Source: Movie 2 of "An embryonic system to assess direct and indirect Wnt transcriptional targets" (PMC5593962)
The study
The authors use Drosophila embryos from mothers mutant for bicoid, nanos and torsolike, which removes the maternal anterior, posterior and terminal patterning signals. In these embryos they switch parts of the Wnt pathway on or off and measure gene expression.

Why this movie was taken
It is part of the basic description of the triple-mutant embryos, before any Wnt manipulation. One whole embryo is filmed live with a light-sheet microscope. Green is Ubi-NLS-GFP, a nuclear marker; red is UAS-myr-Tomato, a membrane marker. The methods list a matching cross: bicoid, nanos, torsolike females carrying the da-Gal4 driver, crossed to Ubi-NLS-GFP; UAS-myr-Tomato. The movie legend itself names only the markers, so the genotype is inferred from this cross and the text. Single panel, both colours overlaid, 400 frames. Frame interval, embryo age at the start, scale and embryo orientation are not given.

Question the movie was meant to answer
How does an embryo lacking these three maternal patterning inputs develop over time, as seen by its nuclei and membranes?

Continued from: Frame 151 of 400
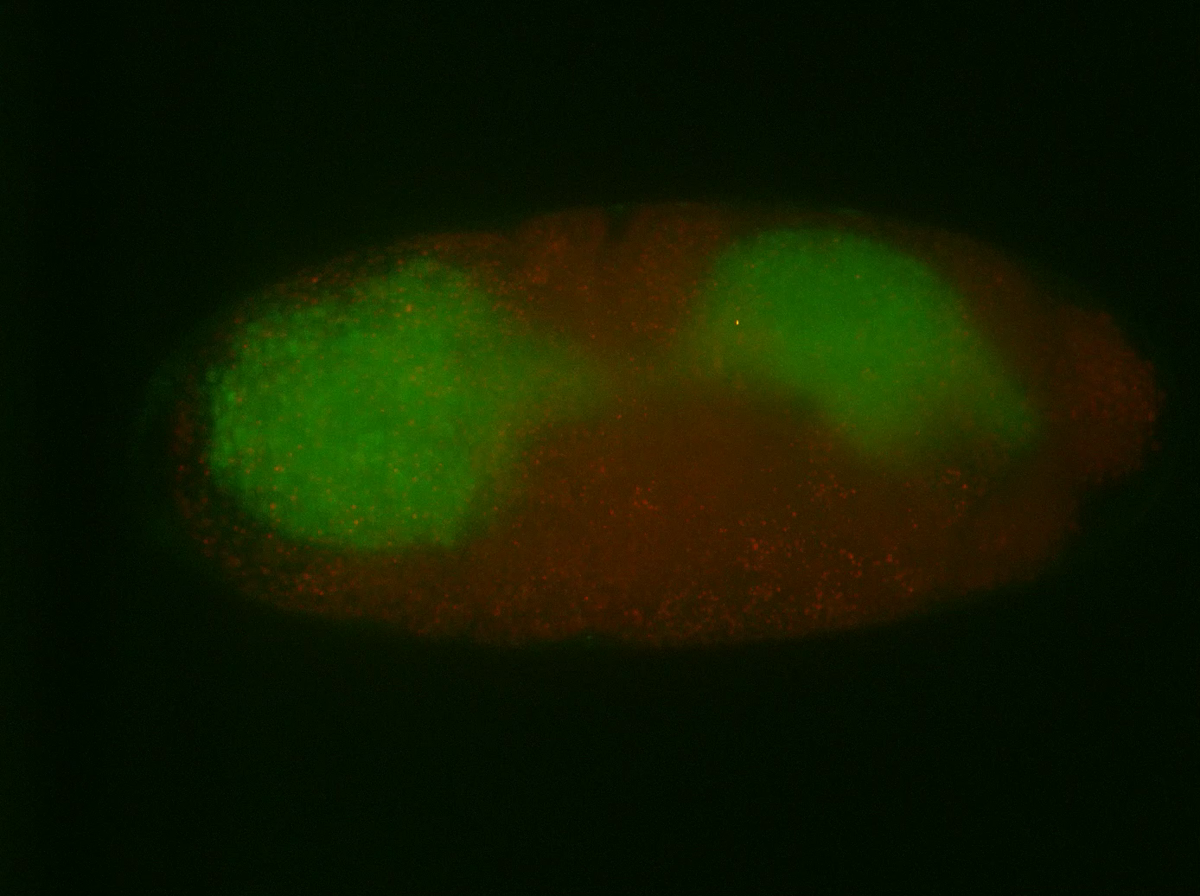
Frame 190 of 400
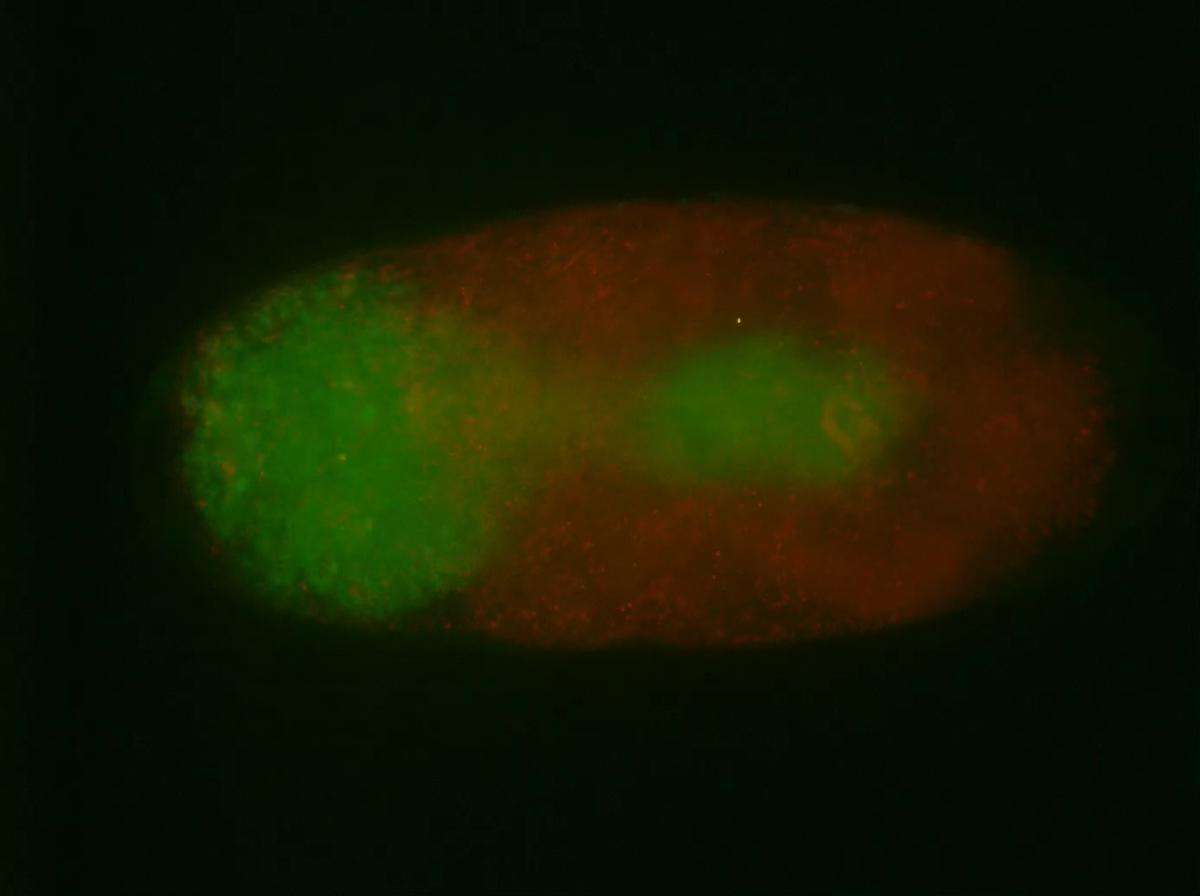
The embryo is settling into a body with thick tissue on both flanks and yolk confined to the axis and one end. The blunt-half yolk leaves its flank, quickly at first, then slowly shrinks into an oval near the midline, joined to the ragged-half mass by a dim bridge. That supports one continuous yolk body squeezed by surrounding epithelium, although rolling around the long axis could also explain the early shift.

In the ragged half, a dark gap beside the yolk opens, then fills as yolk advances almost to the body margin, leaving little visible Tomato rim. Tissue there may be stretching thin or withdrawing. The knob steadily retracts by about 5% of egg length, reversing its earlier outward creep, and broadens, probably through tissue contraction.

Late on, Tomato gathers into a spot, then a curled ring at the poleward end of the oval yolk. This may be a small fold, a lumen or clustered cells; it does not establish gut formation. NLS-GFP nuclei remain unresolved.

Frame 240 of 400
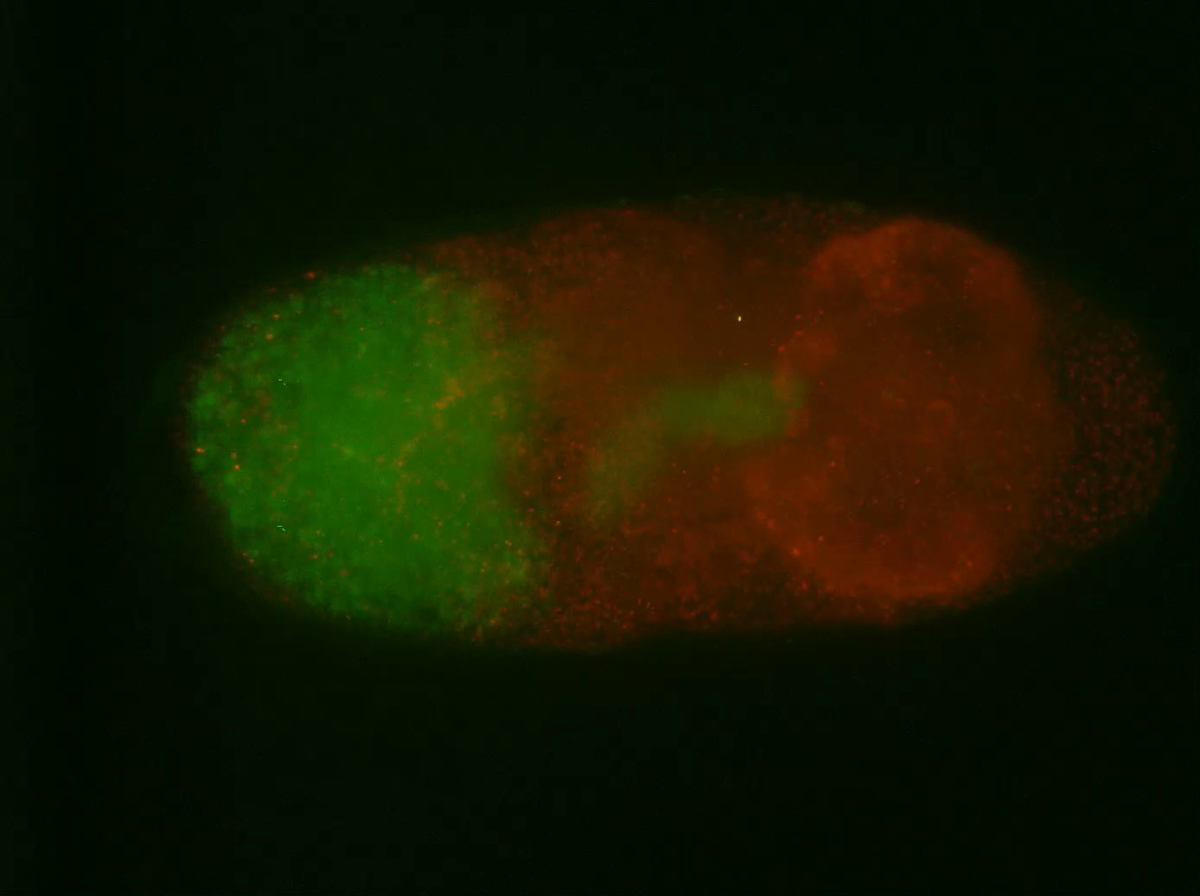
The embryo is compacting tissue in its blunt half into a rounded body that spans most of the egg's width. Two flank lobes, already faintly thickened, sharpen and gain Tomato-rich margins until they join visually as one bulge. Beyond it, a dim, puncta-studded cap emerges, then extends poleward by about 6% of egg length, mostly late. Thick epithelium is probably contracting or folding away from a thinner covering layer; the cap's puncta could be membrane debris from dying cells.

Meanwhile tissue indents the oval yolk and cuts off a rounded pocket in this plane. Much of the remaining axial yolk withdraws into the ragged-half mass, which gains a sharper mid-egg edge. The pocket then lengthens toward that mass, rejoining a trailing piece of axial yolk, and the pair bends into a strand that slides the same way by about 6% of egg length. Compacting tissue is probably squeezing it along the midline, although a depth change could contribute. The curled Tomato ring stays with the pocket until it is lost late on, so it remains unidentified. Branching Tomato lines over the ragged-half yolk may be folds or cell borders in a thin covering. The knob's retraction was therefore not a lasting shortening. NLS-GFP nuclei remain unresolved.

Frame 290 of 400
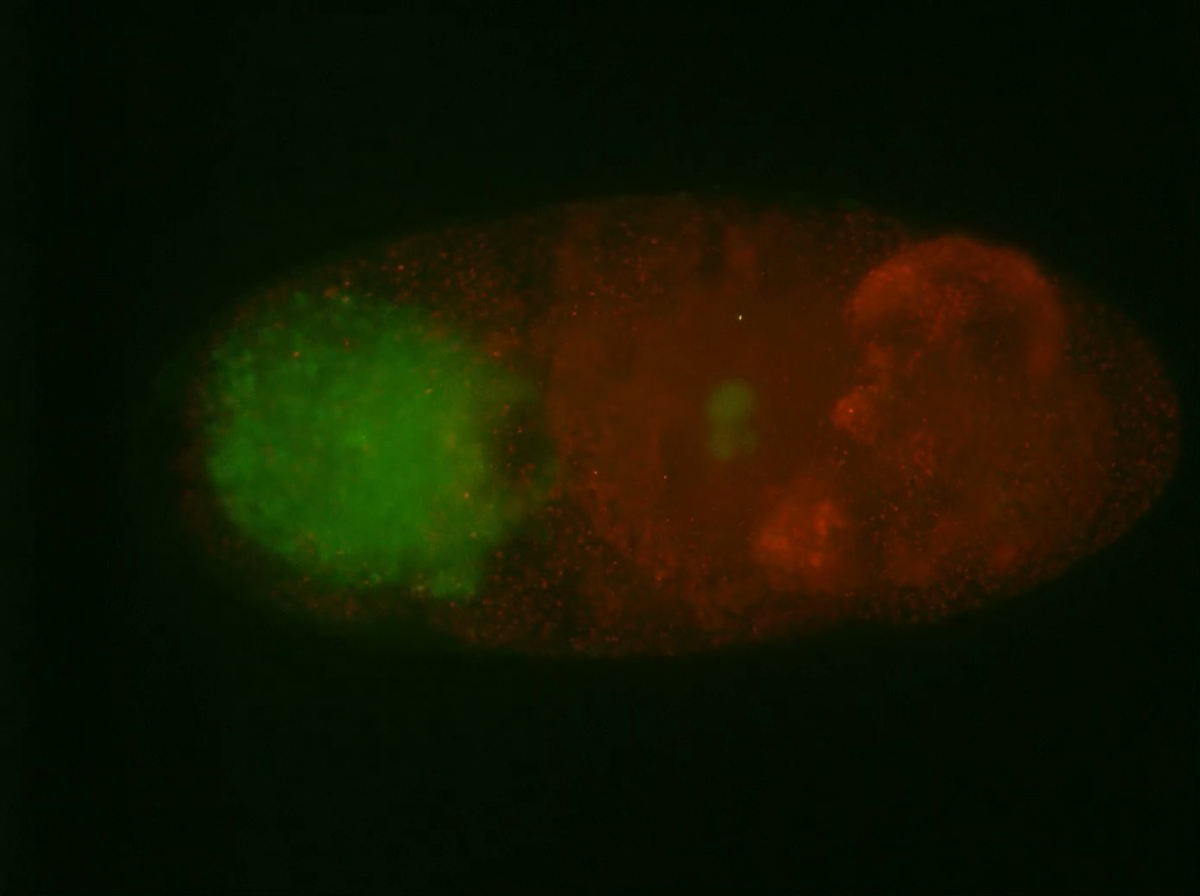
The embryo is separating a compact, tissue-rich body from its remaining yolk. The bent strand breaks early in this plane: its inner part rounds into a small midline pocket that persists, while the other part fades toward the main mass. Later, mid-egg tissue gains a curved edge and a dark, puncta-studded gap opens beside the yolk. Tissue contraction probably drives this, although rotation could also bring the gap into view.

The main yolk narrows by more than a tenth of egg width, leaving a puncta-bearing margin on both flanks; its poleward end draws back slightly, then partly returns. Yolk outside the body could reflect failed gut enclosure, since endoderm formation at the poles normally needs Torso signalling, but no gut wall is resolved.

The joined bulge was not one lasting structure: one lobe keeps a curved, Tomato-rich rim as it shifts poleward, while the other condenses into a bright cluster. Dimmer tissue advances into the cap by about 5% of egg length. NLS-GFP nuclei remain unresolved.

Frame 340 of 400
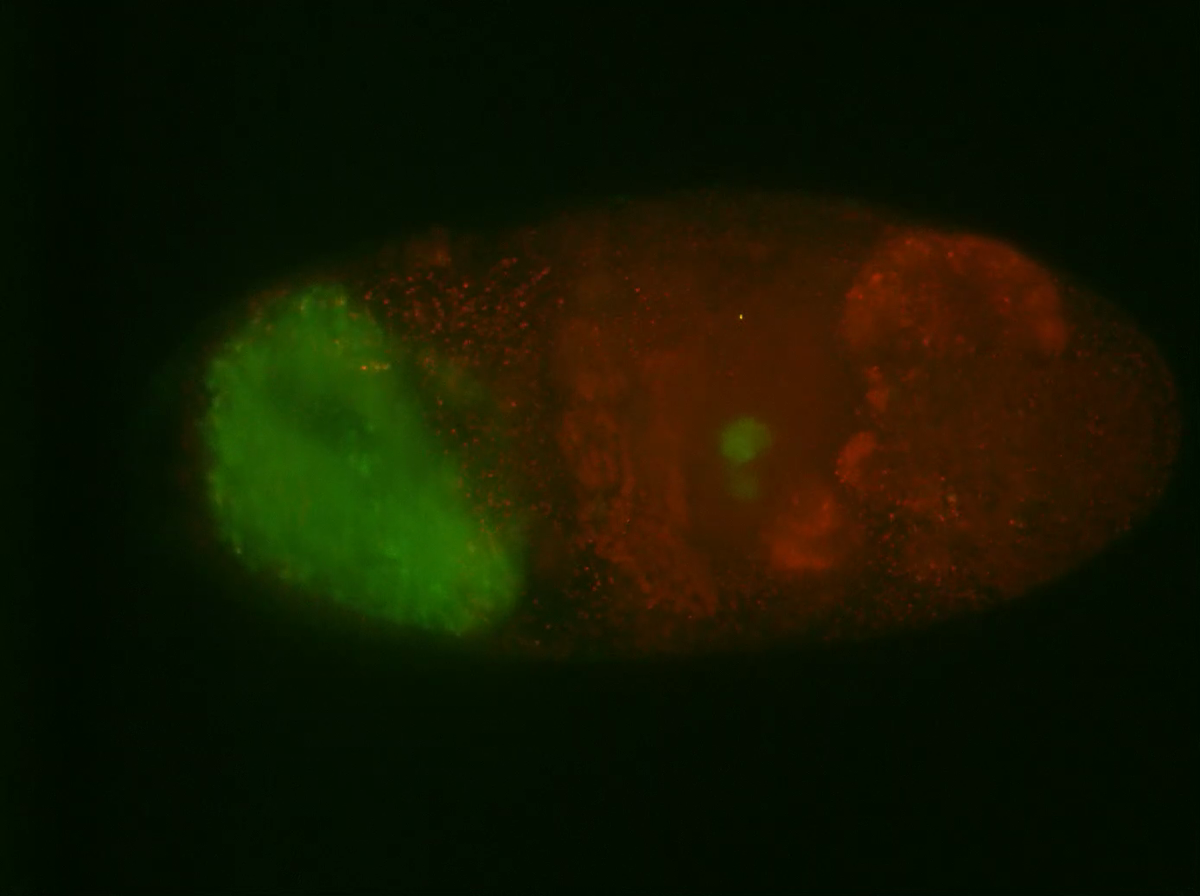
The embryo is remodelling the yolk outside its compact body into a slanted, smoother-edged mass, while the body's mid-egg edge resolves into what are probably individual cells. There Tomato outlines small rounded profiles with dark centres, spaced about 1% of egg length apart, the first cell-like mosaic this movie shows. Yolk recedes from the body by about 5% of egg length along one flank but extends slightly along the other. The body's edge shifts only 1–2%, so the puncta-studded gap widens on one side mainly through yolk displacement. This weakens my earlier idea that tissue contraction was driving separation; an unseen covering layer may squeeze the yolk, or the yolk may be rolling in depth. A dim hollow opens at its flank, is surrounded by yolk, then partly refills, so it is not a lasting cavity.

Late on, larger curled Tomato-rich loops appear along the same edge, probably buckled epithelium or rounded cell groups. The two-lobed midline yolk pocket sharpens into unequal beads, as constricting tissue could cause, and late on starts to drift toward one flank. The condensed Tomato cluster becomes a curved band, suggesting a fold rather than a simple aggregate. Neither this band nor the loops show gut or segment identity, and NLS-GFP nuclei remain unresolved.

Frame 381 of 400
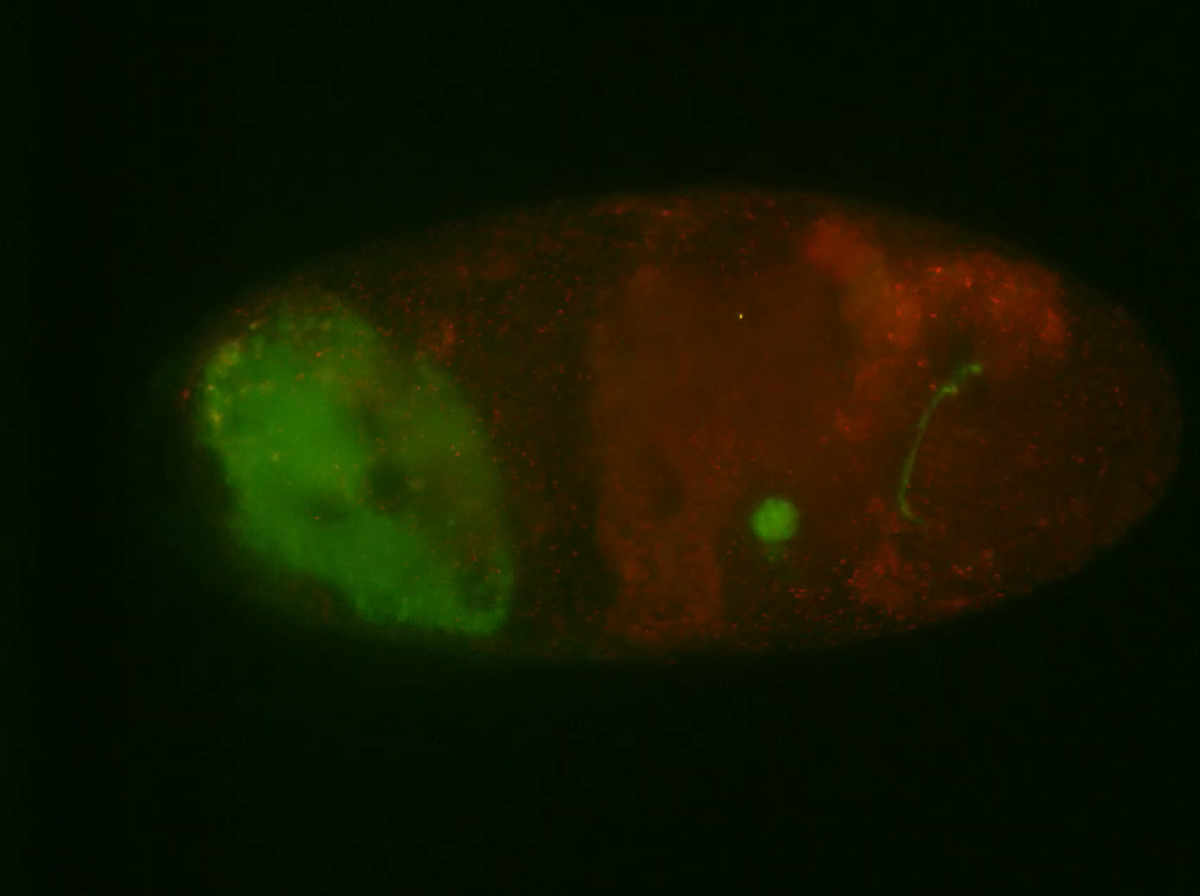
The embryo is still reshaping tissue around its yolk, but much of the recent folding does not last. Along the body's mid-egg edge, the large Tomato-rich loops flatten into a straighter border that shifts away from the main yolk by about 2–3% of egg length, and a small dark gap opens within the tissue. Small rounded, cell-like Tomato profiles remain near one flank, so the tissue smooths without losing its cells there. The curved Tomato band fades too, so I treated it too readily as a fold; it may have moved in depth.

The midline yolk pocket becomes rounder and drifts steadily toward one flank by about a sixth of egg width, while its smaller bead shrinks. Surrounding tissue is probably carrying it, or the body is rolling. The main yolk meanwhile thins near the opposite flank, gains dark hollows and refills toward the body with a smooth convex edge, as a covering membrane might impose.

Midway, a thin curved strand appears in the blunt half and sharpens. It could be yolk squeezed into a crease or autofluorescent cuticle; its form does not suggest NLS-GFP nuclei, which remain unresolved.

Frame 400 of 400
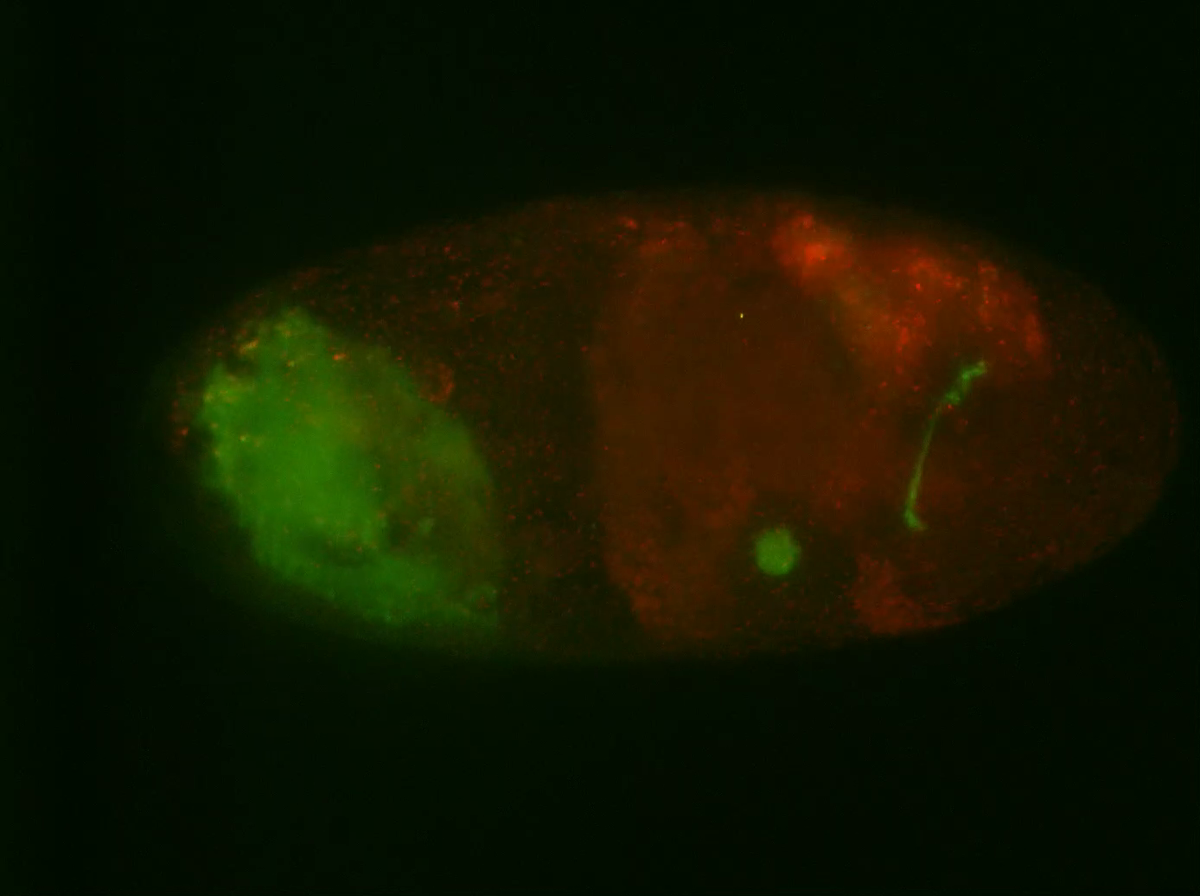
The embryo has nearly settled, with only slow local rearrangement around a body whose mid-egg border barely moves. The small yolk pocket drifts a further 6–7% of egg width toward the same flank, and the faint remnant of its smaller bead disappears, while the strand stays almost in place. This weakens my suggestion that the whole body is rolling; nearby tissue is more likely carrying the pocket.

On the opposite flank, the Tomato-rich tissue brightens and draws back slightly from the pole, probably by local contraction or crowding of membranes, although a depth change could contribute. The strand becomes thicker and brighter without dispersing, which favours a lasting structure such as cuticle or a lumen lining over loose yolk, but cannot identify it. The main yolk partly fills its hollows and recedes slightly at its mid-egg corner.

The movie ends with most visible yolk outside the compact body and no recognisable gut or segments. NLS-GFP nuclei were never resolved, so cell number and fate remain unknown.

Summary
This Drosophila embryo develops around a yolk mass without maternal anterior, posterior or terminal instructions. In frames 1–55 its autofluorescent yolk streams along and across the egg. The blunt-end yolk pushes toward its pole three times, peaking near frames 6, 23 and 48, and draws back each time, probably driven by cortical contraction, although cell layers and stage are unresolved. A lasting arch of yolk-poor material divides the yolk in this plane by frame 55. Between about frames 56 and 80 the body pulls off the shell at the blunt pole, later grows a knob there, and then withdraws at the ragged pole. Myr-Tomato rises from about frame 56, consistent with zygotic expression if the inferred cross is right.

From frame 121 a Tomato-bearing, probably cellularised body gathers yolk into its ragged half, filling that end by frame 190. Between frames 190 and 290 tissue in the other half compacts, a small yolk pocket is cut off, and most visible yolk is left outside the body. Small cell-like Tomato outlines resolve along the body's edge around frames 300–331. By frame 400 movement has slowed, leaving a compact body, outlying yolk, a bright strand and a thin, puncta-studded covering.

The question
The movie answers this partly. Lacking all three inputs, the embryo still expresses myr-Tomato, shapes thick tissue and keeps remodelling it (frames 96–381). It shows no recognisable germband extension, polar gut invagination, head or segments. The paper's phase-contrast movie of the same triple mutant also ends with a rounded body and yolk outside it at one pole, so the outcome is not unique to this embryo. Without a wild-type movie, the missing inputs cannot be shown to cause it.

NLS-GFP never resolves nuclei: tissue signal in that channel hardly changes while Tomato rises more than tenfold, so most of what it shows is probably yolk autofluorescence. Tomato resolves a cell-like mosaic only locally and late. Division, the time of cellularisation and fate remain unknown. Stored detail sharpens every 30 frames, so sudden changes in fine puncta are not biology. One visible plane without a time scale cannot establish timing.

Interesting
First, most visible yolk ends outside the compact body, at one end (frames 240–400). In the phase-contrast movie, yolk lies inside the body, then moves out into one end within a few frames. Here it gathers at that end over frames 121–190, and a sudden escape was not seen. Gut enclosure may have failed, or the body wall may have opened. In wild type the amnioserosa covers the dorsal yolk sac [PMC9574642], so a thin covering may still hold the yolk. I am confident of the arrangement and unsure of the cause. Amnioserosa and endoderm markers with full-depth imaging would test this, as would restoring Torso signalling.

Second, a thin strand sharpens between frames 340 and 381 and thickens by frame 400. It may be cuticle, a lumen lining or creased yolk. Confidence in its identity is low. Emission spectra, chitin staining and electron microscopy could distinguish these.

Third, tissue becomes unequal along the axis despite the missing inputs, with thick tissue in one half and yolk in the other (frames 190–400). In the phase-contrast movie the yolk ends at the pole with a micropyle-like knob, probably anterior; here orientation is unknown. Residual asymmetry, egg geometry or mechanical instability could explain this. Filming many embryos with the micropyle marked would show whether the yolk always chooses the same pole.

